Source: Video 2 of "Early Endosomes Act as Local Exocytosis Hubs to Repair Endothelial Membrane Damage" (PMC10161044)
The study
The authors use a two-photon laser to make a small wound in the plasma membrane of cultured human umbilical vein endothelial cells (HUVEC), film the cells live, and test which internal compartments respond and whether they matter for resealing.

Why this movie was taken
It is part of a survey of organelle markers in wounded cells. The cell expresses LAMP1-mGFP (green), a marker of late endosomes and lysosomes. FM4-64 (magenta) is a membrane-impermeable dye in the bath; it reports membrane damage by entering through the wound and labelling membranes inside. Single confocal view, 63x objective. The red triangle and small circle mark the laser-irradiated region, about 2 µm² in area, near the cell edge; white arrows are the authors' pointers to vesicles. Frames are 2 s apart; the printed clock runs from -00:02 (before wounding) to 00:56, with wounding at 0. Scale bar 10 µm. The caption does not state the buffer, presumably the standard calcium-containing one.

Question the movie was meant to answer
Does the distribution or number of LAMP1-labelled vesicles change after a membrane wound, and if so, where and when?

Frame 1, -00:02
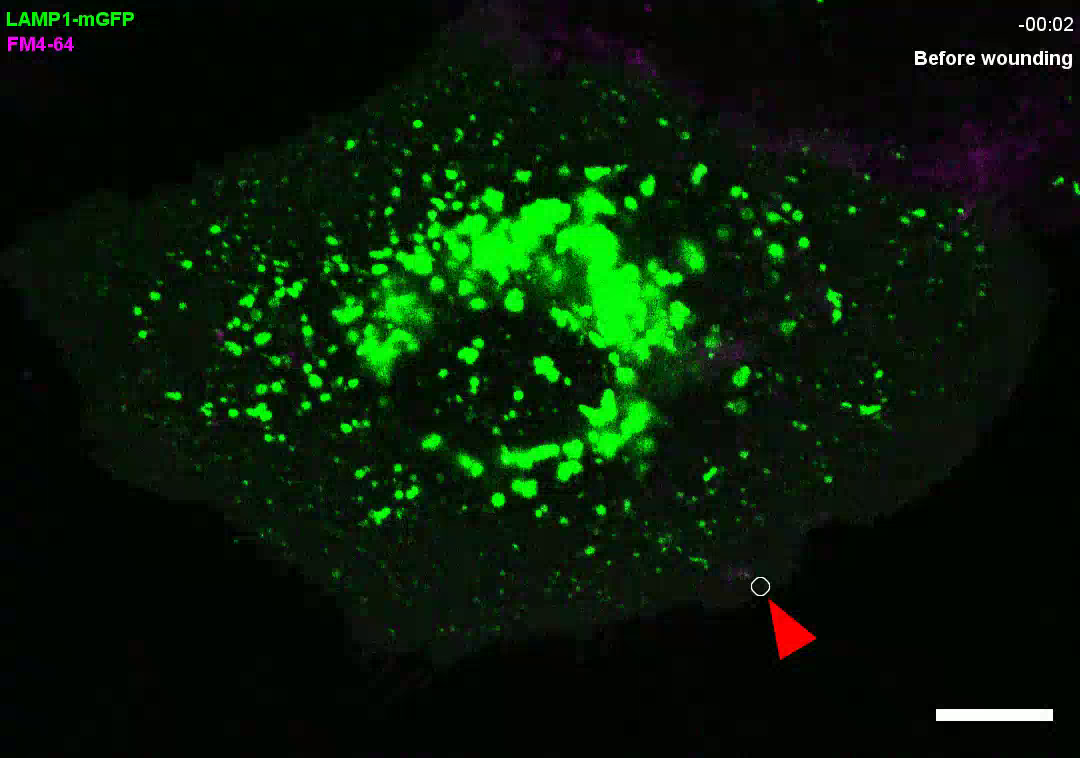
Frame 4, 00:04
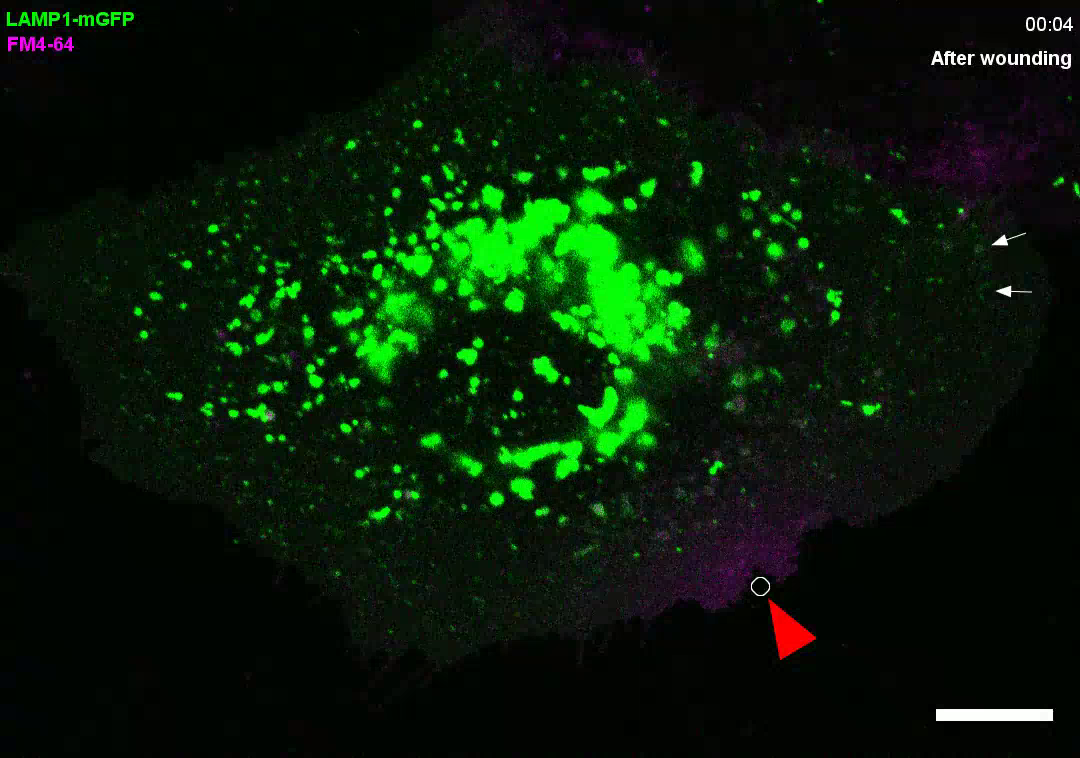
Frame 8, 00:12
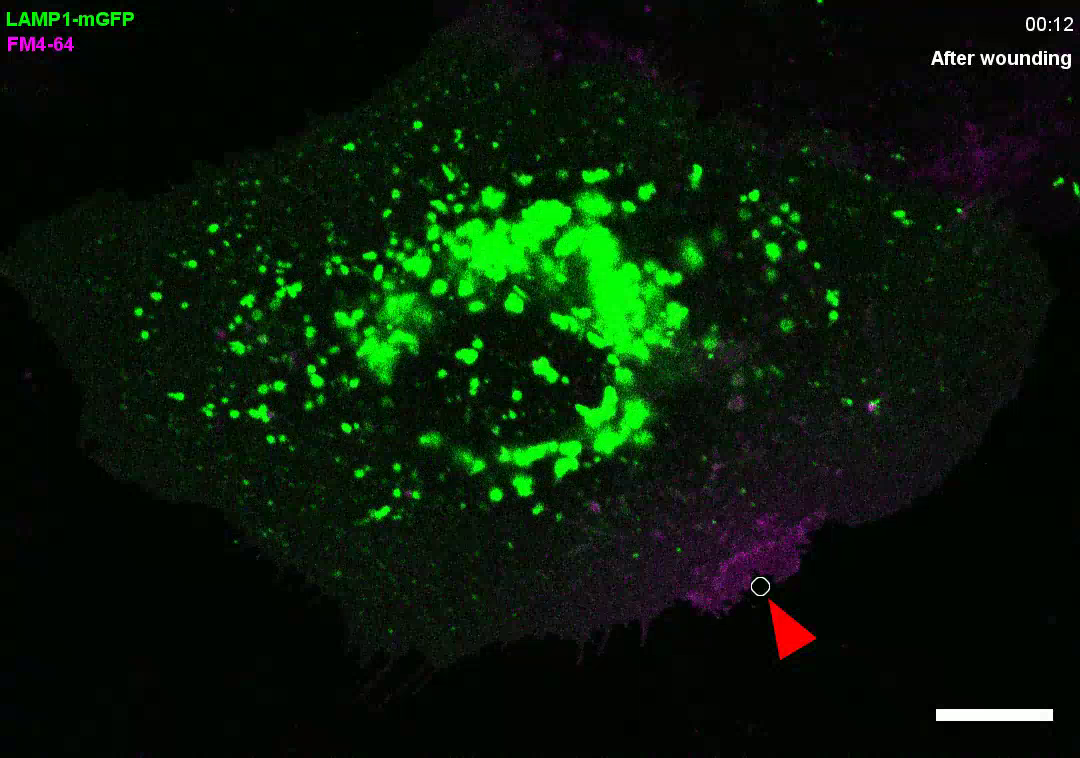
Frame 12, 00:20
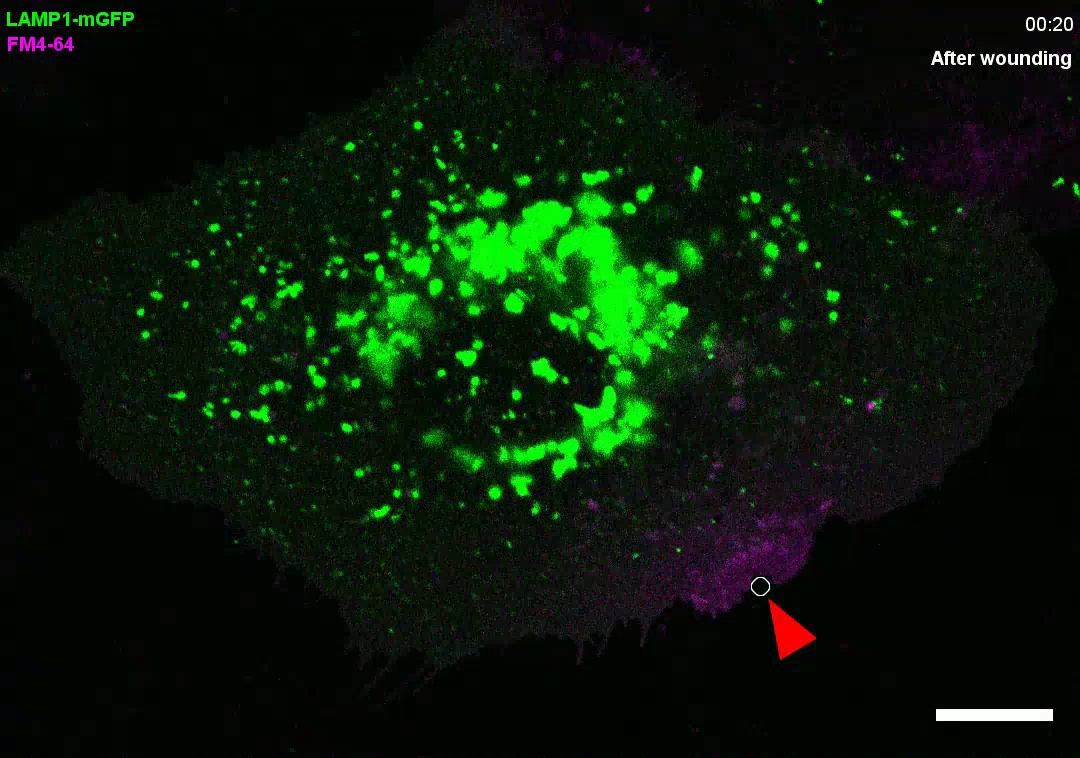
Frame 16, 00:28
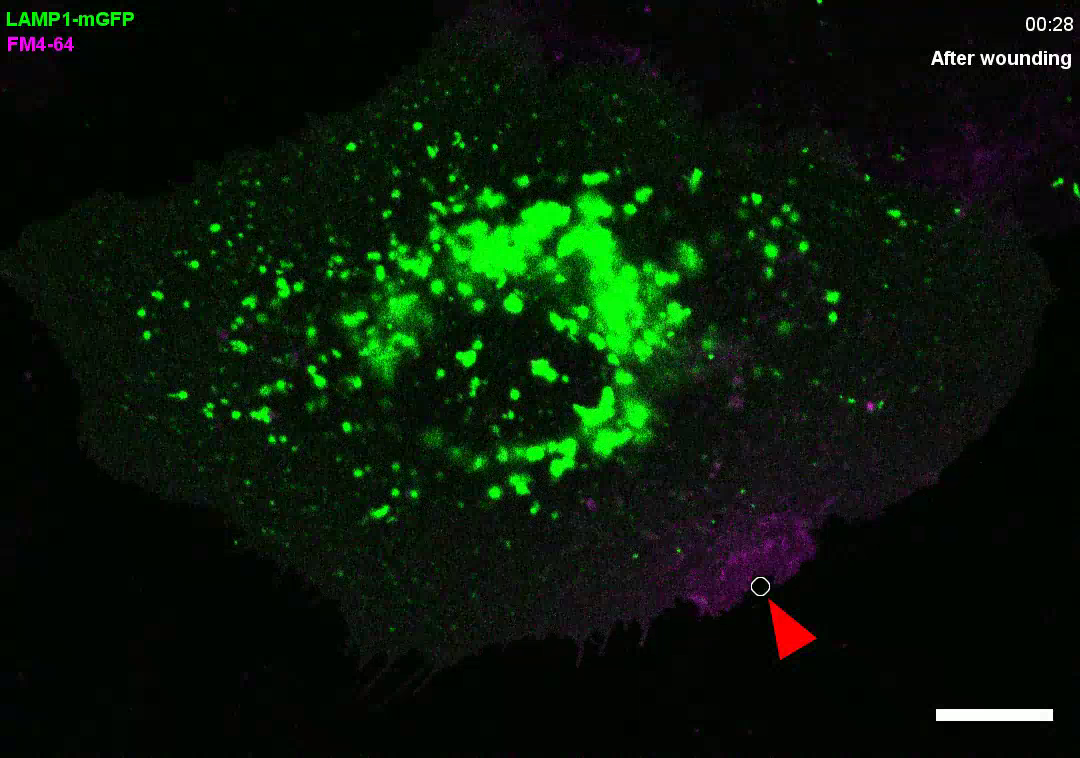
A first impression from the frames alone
Distant vesicles exchange LAMP1 for FM4-64 within seconds, with no dye front reaching them. Seen: isolated vesicles far from the wound gain FM4-64 and lose LAMP1 in place while the cytoplasm between stays nearly dye-free. The first do so by 00:02-00:04, and the vesicle 47 µm away does so at 00:12, later losing both labels. Known: an open fusion pore gives bath dye access to the vesicle membrane. Inference: each vesicle reports its own opening to the bath, so exocytosis is cell-wide rather than confined to the wound. Calcium moving by buffered diffusion would probably need longer than 2-4 s to cross 30-40 µm, so a regenerative calcium wave, or an electrical or mechanical signal, deserves testing.

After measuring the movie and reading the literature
A few distant lysosomes open after a wound
In one laser-wounded human endothelial cell, three lysosomes 31–47 µm from the wound took up bath dye while losing their own membrane protein within 2–12 seconds, as expected if they fused with the cell surface.

What cannot be tested comes first. This movie has two frames before the wound, no pH or Ca2+ reporter and no unwounded control with the dye. So whether the wound caused each event, and whether each is a fusion pore, is inferred.

A lysosome that fuses with the cell surface opens to the bath: a membrane dye should stain it and its LAMP1 should leave. The reader named three such vesicles, and 3 of 3 are in the pixels. At 31.1, 44.4 and 47.4 µm from the breach, magenta rises from 16 to 53–67, from 18 to 112 and from 4 to 53 at 00:02, 00:04 and 00:12, while green falls over the following frames. Magenta around the two measured vesicles stays at 1–6 through 00:12, so dye did not spread from the wound. Spots turn white before magenta, which argues against unmasking of older dye.

The wider claim does not hold up by counting. Of 362 vesicles beyond 30 µm, four detections (three objects) gain dye: 1.1%, against 0.7% of random positions. None of 37 that lost LAMP1 gained dye. The detector misses moving vesicles, including one of the three, but there is no evidence that each loss reports an opening. Similar dye spots appear in the transferrin movie at 38 and 43 µm, without a lysosome marker; the 2xFYVE movie shows none clearly.

Lysosome exocytosis is the best explanation, about 80% likely for these three vesicles. The paper reaches it independently: LAMP1-pHluorin brightens where LAMP1-mApple disappears (Fig. S7), events need external Ca2+ and are blocked by U18666A (Fig. 2), and the text says they occur across the cell, probably at a lower Ca2+ threshold than early endosomes. Yet the plotted rise covers circles 2–4 and is not visible in 5–6, where the 44 and 47 µm vesicles probably lie. Far events are sparse.

A regenerative, electrical or mechanical signal is not required. The paper's Ca2+ images show signal over much of the cell by 2.98 s; they do not separate passive from amplified spread. Events also do not sweep outwards: 44 µm precedes 18 µm, and a gain at 28.6 µm comes at 00:38.

What is left as new is small: the dye readout of three distant vesicles in one cell, not described in the passages I read. Fig. S5B, the Ca2+-free LAMP1 experiment, I know only by caption. The observation is real; its main biological meaning is already in the source paper.

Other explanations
1) Spontaneous fusion or dye uptake unrelated to the wound: about 10%. For: two pre-wound frames only, a late gain at 00:38, population rate near random. Against: the first two named events fall within 4 s of wounding; the paper's EGTA and low-power controls (which do not score FM4-64 spots).
2) Laser or light damage to lysosomes, or focus and motion: about 4%. Defocus would not add dye; damage 31–47 µm from a 2 µm² target is unlikely. Not tested here.
3) Pre-loaded dye unmasked as green falls: about 2%. M is near baseline before and rises while green is still bright.
4) Dye spreading through cytosol: about 2% at 31–44 µm, annulus M 1–6; the 47 µm annulus was not printed. More plausible within about 18 µm.
Remaining 2%: other causes.
Sub-question, regenerative Ca2+ wave, electrical or mechanical signal versus plain Ca2+ entry: untested. The paper's Ca2+ images show fast spread and so remove the need for a non-Ca2+ signal, but do not separate passive from regenerative spread.

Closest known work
Nearest, opened: PMC10161044, the source itself: same movie, LAMP1-pHluorin exocytosis near and far, Ca2+ spread. Left as new: only the bath-dye readout of 3 distant vesicles in 1 cell.
PMC10667805 (opened, passages): Ca2+-triggered early endosome exocytosis after injury; FM dye for repair kinetics; no distant FM loading in the passages read.
PMC7391398 (opened, passages): reversible exocytosis of large vesicles and LAMP1-EGFP lysosomes in astrocytes; FM4-64 as surface label; no wound.
Not opened, abstracts only: PMC2882333 and PMC4265738 (lamellar body fusion pores), PMC4169479 (transient Weibel-Palade body fusion), PMC3776555 and PMC4814109 (lysosome exocytosis in repair).

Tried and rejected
Codec or bleed-through: rejected for the three vesicles (persistent, white intermediate). Arrow overlays gave false hits near (1021,234) and (1029,292), removed by eye. First wound coordinate wrong, corrected in a check. Population link between far LAMP1 loss and dye gain: came out against (0 of 37 lost, 4 of 325 kept; 1.1% against 0.7% random), with a detector that misses moving vesicles. Outward sweep: against (44 µm at 00:04 before 18 µm at 00:06; 47 µm at 00:12; 28.6 µm at 00:38). Three searches on FM-dye entry or fusion-pore staining of lysosomes found no wound case; word-matched search, so weak evidence. Histamine movie opened, not measured.

